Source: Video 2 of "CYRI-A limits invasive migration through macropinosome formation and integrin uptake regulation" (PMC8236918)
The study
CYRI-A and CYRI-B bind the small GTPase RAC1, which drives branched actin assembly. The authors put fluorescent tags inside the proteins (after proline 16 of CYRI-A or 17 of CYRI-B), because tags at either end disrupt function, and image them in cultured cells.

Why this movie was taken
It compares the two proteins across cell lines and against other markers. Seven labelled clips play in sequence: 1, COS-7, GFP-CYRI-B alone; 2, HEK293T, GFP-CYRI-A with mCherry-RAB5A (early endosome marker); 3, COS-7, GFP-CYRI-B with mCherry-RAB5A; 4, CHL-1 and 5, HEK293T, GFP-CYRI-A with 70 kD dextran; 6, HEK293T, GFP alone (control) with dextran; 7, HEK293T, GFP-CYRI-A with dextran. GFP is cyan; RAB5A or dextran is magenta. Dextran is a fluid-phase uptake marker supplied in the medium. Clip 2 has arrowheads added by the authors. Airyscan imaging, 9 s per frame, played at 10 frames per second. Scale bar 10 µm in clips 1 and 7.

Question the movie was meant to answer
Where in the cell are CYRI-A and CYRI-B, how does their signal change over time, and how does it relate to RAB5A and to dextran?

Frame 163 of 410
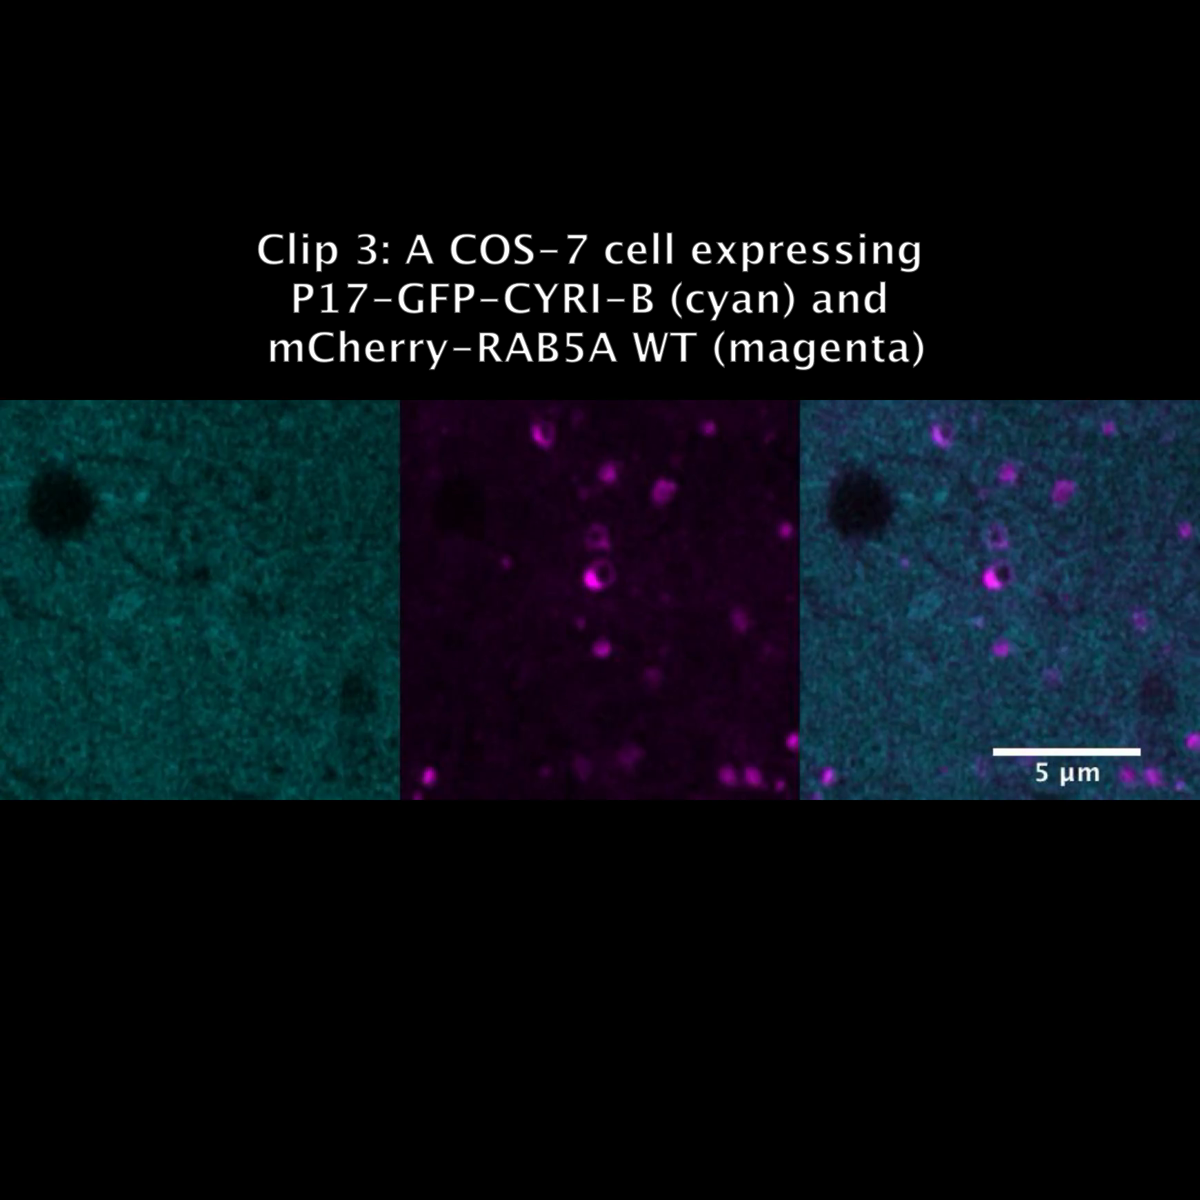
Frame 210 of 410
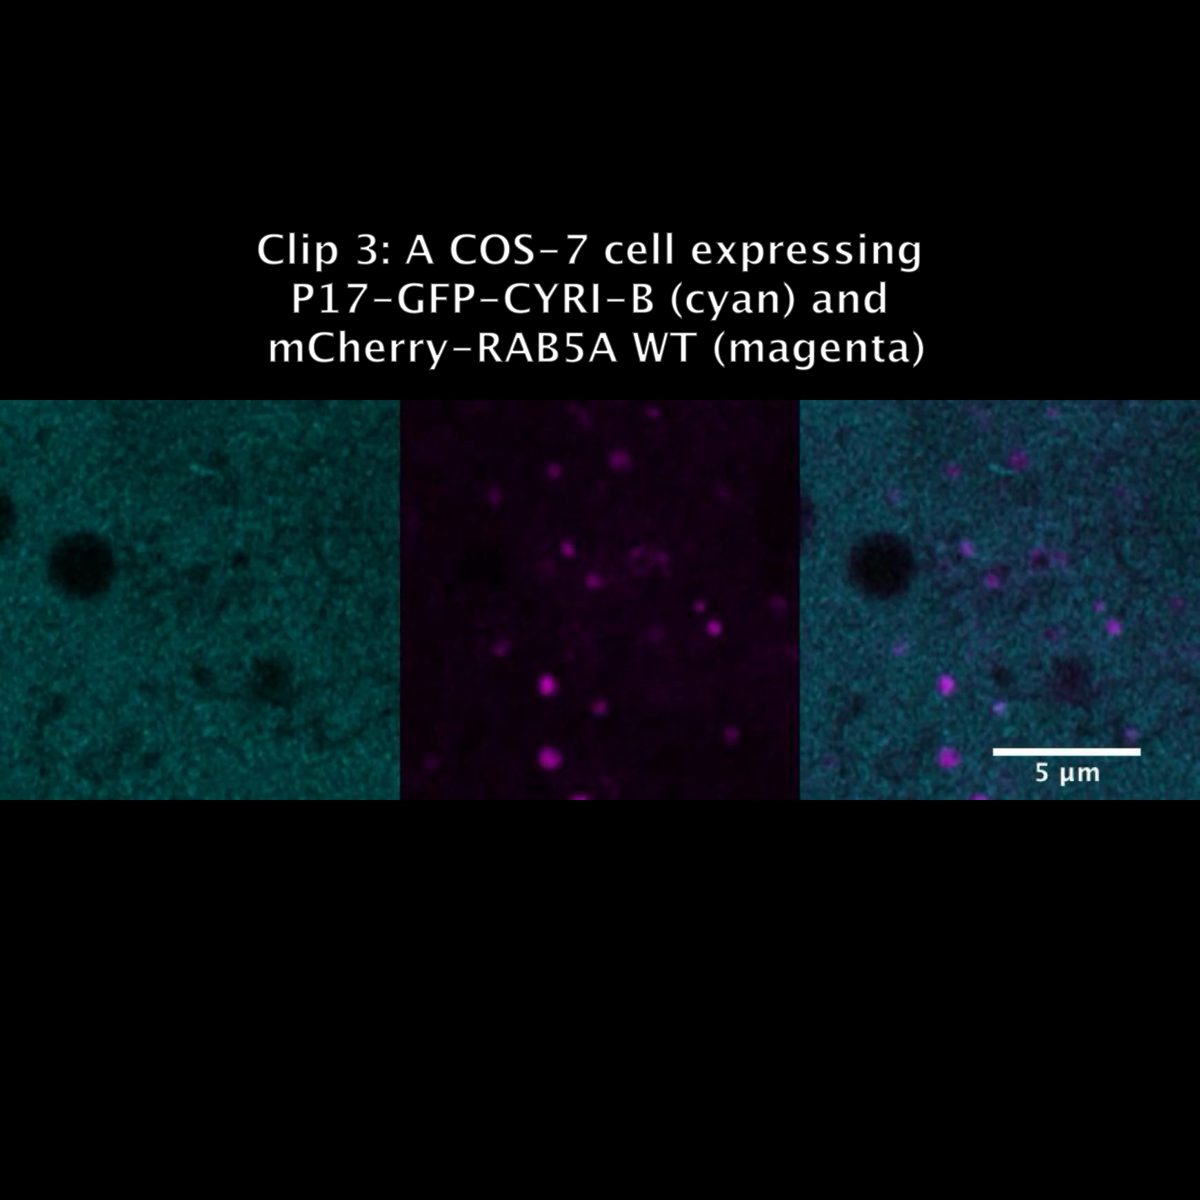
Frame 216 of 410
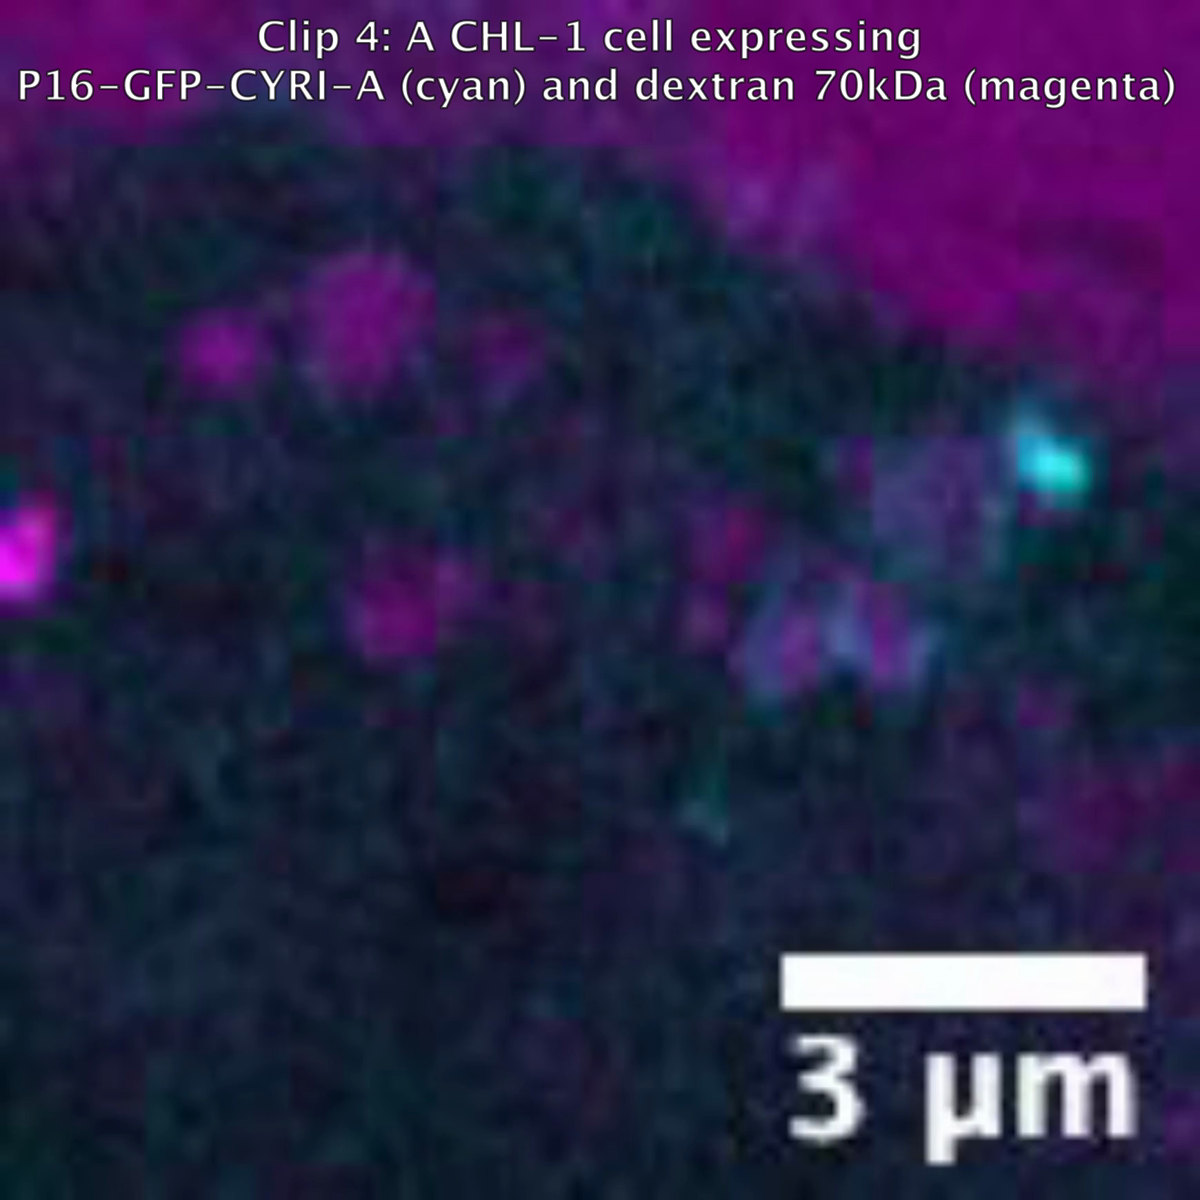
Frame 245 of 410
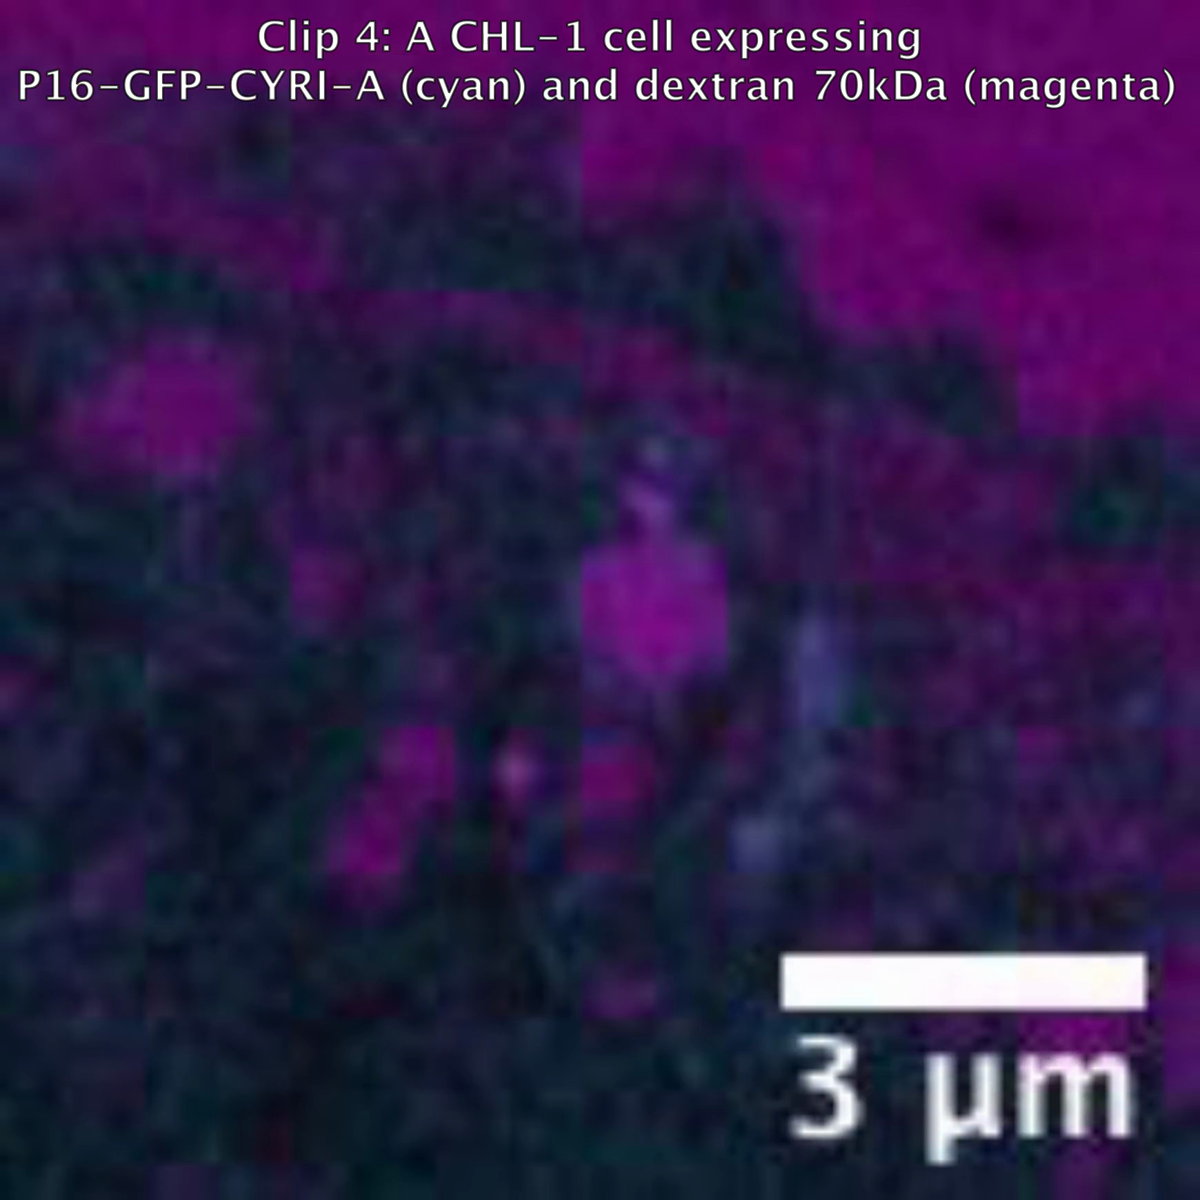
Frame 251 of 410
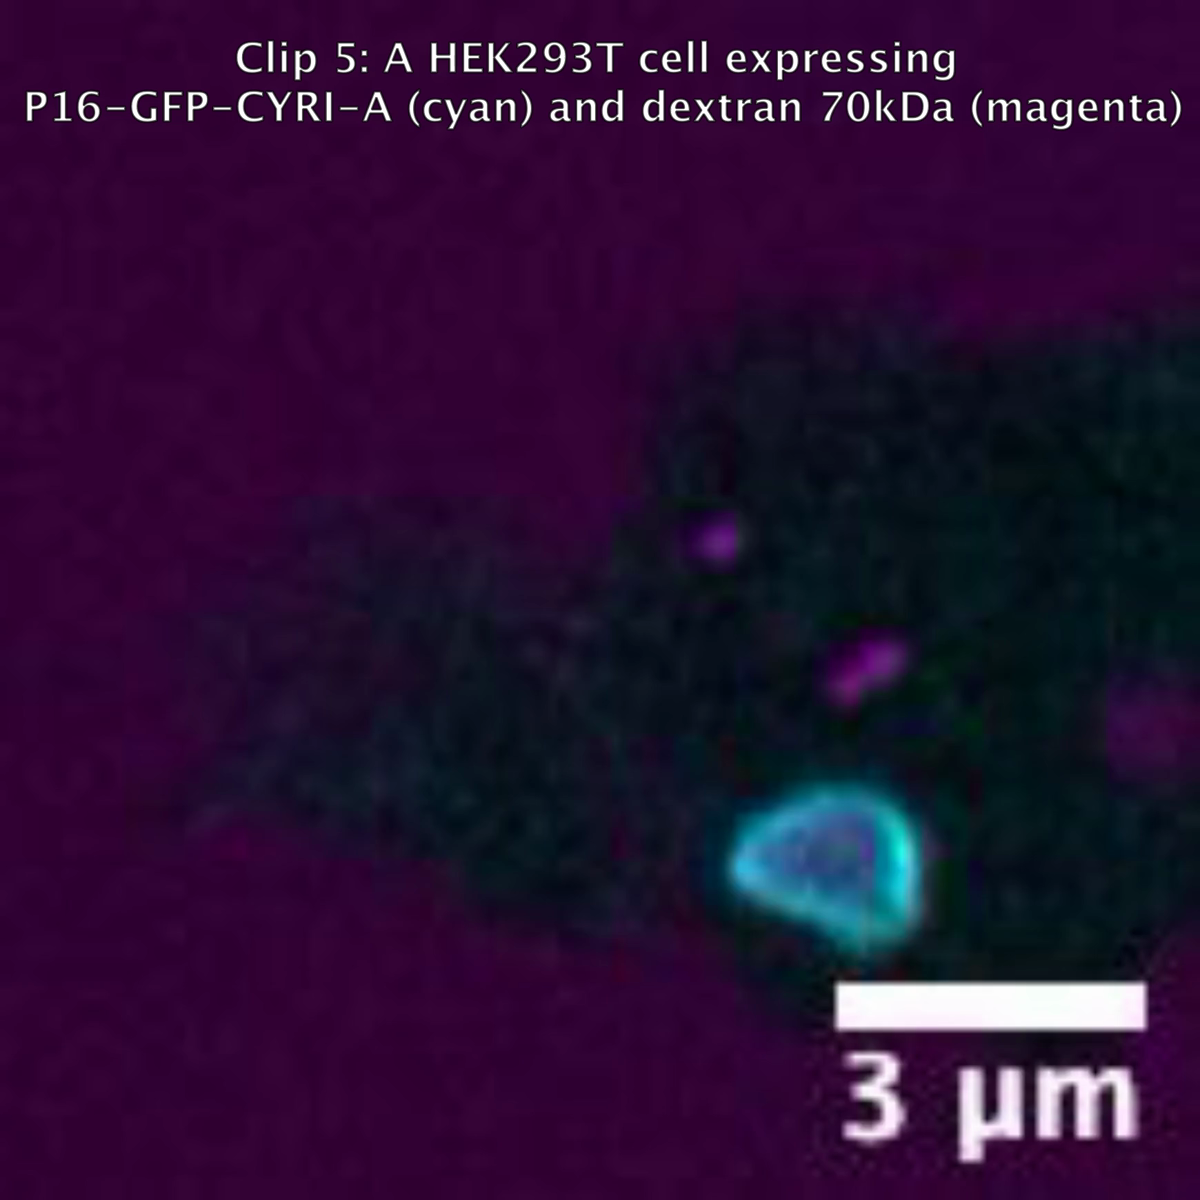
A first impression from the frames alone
A nearly bare lumen appears to gain a second CYRI-A coat after meeting a dense CYRI-A patch. Seen, from the closer frame series in the notes: a first coat fades, its lumen shifts against a dense CYRI-A patch, the patch thins, and a fresh coat spreads around a dextran lumen there. Frames 223 and 234 show coated compartments, and 245 shows a compact bare dextran body with a faint strip. Established: maturation is usually described as one-way. Inference: fusion with a younger coated compartment could return a macropinosome to an earlier state, or RAC1 could be reactivated on it. Identity of the lumen across the jump is uncertain.

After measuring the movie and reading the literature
A vesicle's protein coat fades, then returns
In one event in one melanoma cell, the CYRI-A coat on a freshly swallowed droplet faded while a dense CYRI-A patch stayed attached, and then what is probably the same droplet was coated again as the patch thinned, with no gain in total CYRI-A.

First, what is missing. This is one event, in one cell, in a single optical section, with no membrane or RAC1 marker. The one identity test that could be run, overlap of the lumen between frames, fails at the decisive step (230-231: 0.00). No clear repeat was found in five other movies, which were mostly sampled.

A macropinosome is swallowed fluid wrapped in membrane. CYRI-A usually coats it once, for about a minute, and leaves. Here a coated body near the margin of a CHL-1 cell loses most of its coat beside a dense CYRI-A patch; a lumen beside the patch is then coated as the patch thins. Rim signal away from the patch falls from 225 units (frame 222) to 38 (230), recovers to 111-123 (233-236), and is lost again by 241. Lumen dextran stays bright and cytosolic GFP steady, so bleaching and a plain focus shift are unlikely, although the lumen's section shrinks and regrows. The other compartment followed rises and falls only once.

The first reader suggested fusion or renewed RAC1 activity. The patch begins as the rim and tail of the same coated compartment (frame 225). During the return, dense signal falls from 216 to 37 and the rest rises from 105 to 257, while the total stays near 300-330. That fits CYRI-A re-spreading from an existing pool better than fresh recruitment, although balanced loss and recruitment would look the same. I do not claim that the first coat drained into the patch: the total fell from 492 to 328 and dense signal did not rise, with the patch saturated. Release to the cytosol is equally possible.

Is it one lumen? At 230 it is stretched into the notch of the patch; at 231 a lumen fills that notch and none remains behind. I give one lumen about 70%. Two lumens, each coated once, is the main rival. Pinching off and refusion cannot be told from a continuous neck.

Contact alone seems not to be enough: in Video 8 a Btk ring pressed against a CYRI-A-coated ring gains no clear coat. Tubules attached to coated bodies occur elsewhere without recoating.

The paper's Fig. S2 K shows this event but ends at 45 s, before the patch, and the passages found describe single flashes. The source is the only paper opened; related work on tubules and sorting was seen as abstracts. Photobleaching the patch during a fast volume series with a membrane marker would decide.

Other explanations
1. Two lumens, each coated once (about 25-30%). For: zero overlap at 230-231; smaller section at 230. Against: the old lumen points into the notch, vanishes as the other appears there, and no similar dextran body lies there in 230. Not excluded, and it is the first reader's own refuting case.
2. Fusion of a nearly bare body with a separate coated one (about 15%). For: small coated bodies lie against the first one at 217-220 and are later indistinguishable from it. Against: the patch arises from the same rim at 225. Pinching off and refusion would look the same here. It overlaps with the best reading, since CYRI-A still comes from the patch.
3. Fresh RAC1 activation and recruitment (about 5-10%). Against: no rise in total in 231-236; the neighbour's first coating rose about tenfold. Loss balanced by new recruitment would also give a constant total. No RAC1 or PIP3 marker.
4. Focus or bleaching alone (about 5%). Against: dextran contrast, lumen-centre GFP and cytosol. For a partial focus effect: the fall in section area.
5. Saturation affects the patch to frame 232 but not the recovered rim.

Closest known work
PMC8236918 (source; passages and Fig. S2 opened; the only paper opened): CYRI-A appears transiently on vesicles and sometimes tubules, in this same clip. What is left as new is one possible second coat on the same lumen, with CYRI-A coming from an attached patch.
Seen as search abstracts only, not opened, so only leads: PMC8203412 (Rac1 deactivation and Rab10 tubules in macrophages; other protein, no return in the abstract); PMC8325962 (JIP4-Phafin2 tubules on maturing macropinosomes; later stage); PMC9203271 (osmotic shrinkage promotes budding; no CYRI); PMC4634128 (IRSp53 sorting on membrane tubes in vitro; other protein); PMC8980073 (fusion of early with late macropinosomes in Dictyostelium).

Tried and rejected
Bleaching and splices do not explain it; focus is unlikely but not fully excluded. Drainage of the first coat into the patch was my first claim and is withdrawn as a measured result: dense GFP did not rise in 226-229 and the total fell, with saturation hiding the answer. Automatic tracking for double flashes in V2 clip 7 and V1 clip 1 gave 21 tracks of at least 5 frames; several have more than one peak, but neighbours are merged, so it neither supports nor excludes repeats. V8 clip 2 shows a CYRI-A-coated ring pressed for over 10 frames against a Btk ring with little CYRI-A, which gains no clear coat: a case against transfer by contact alone. V7 clip 1 is too crowded to follow identity.

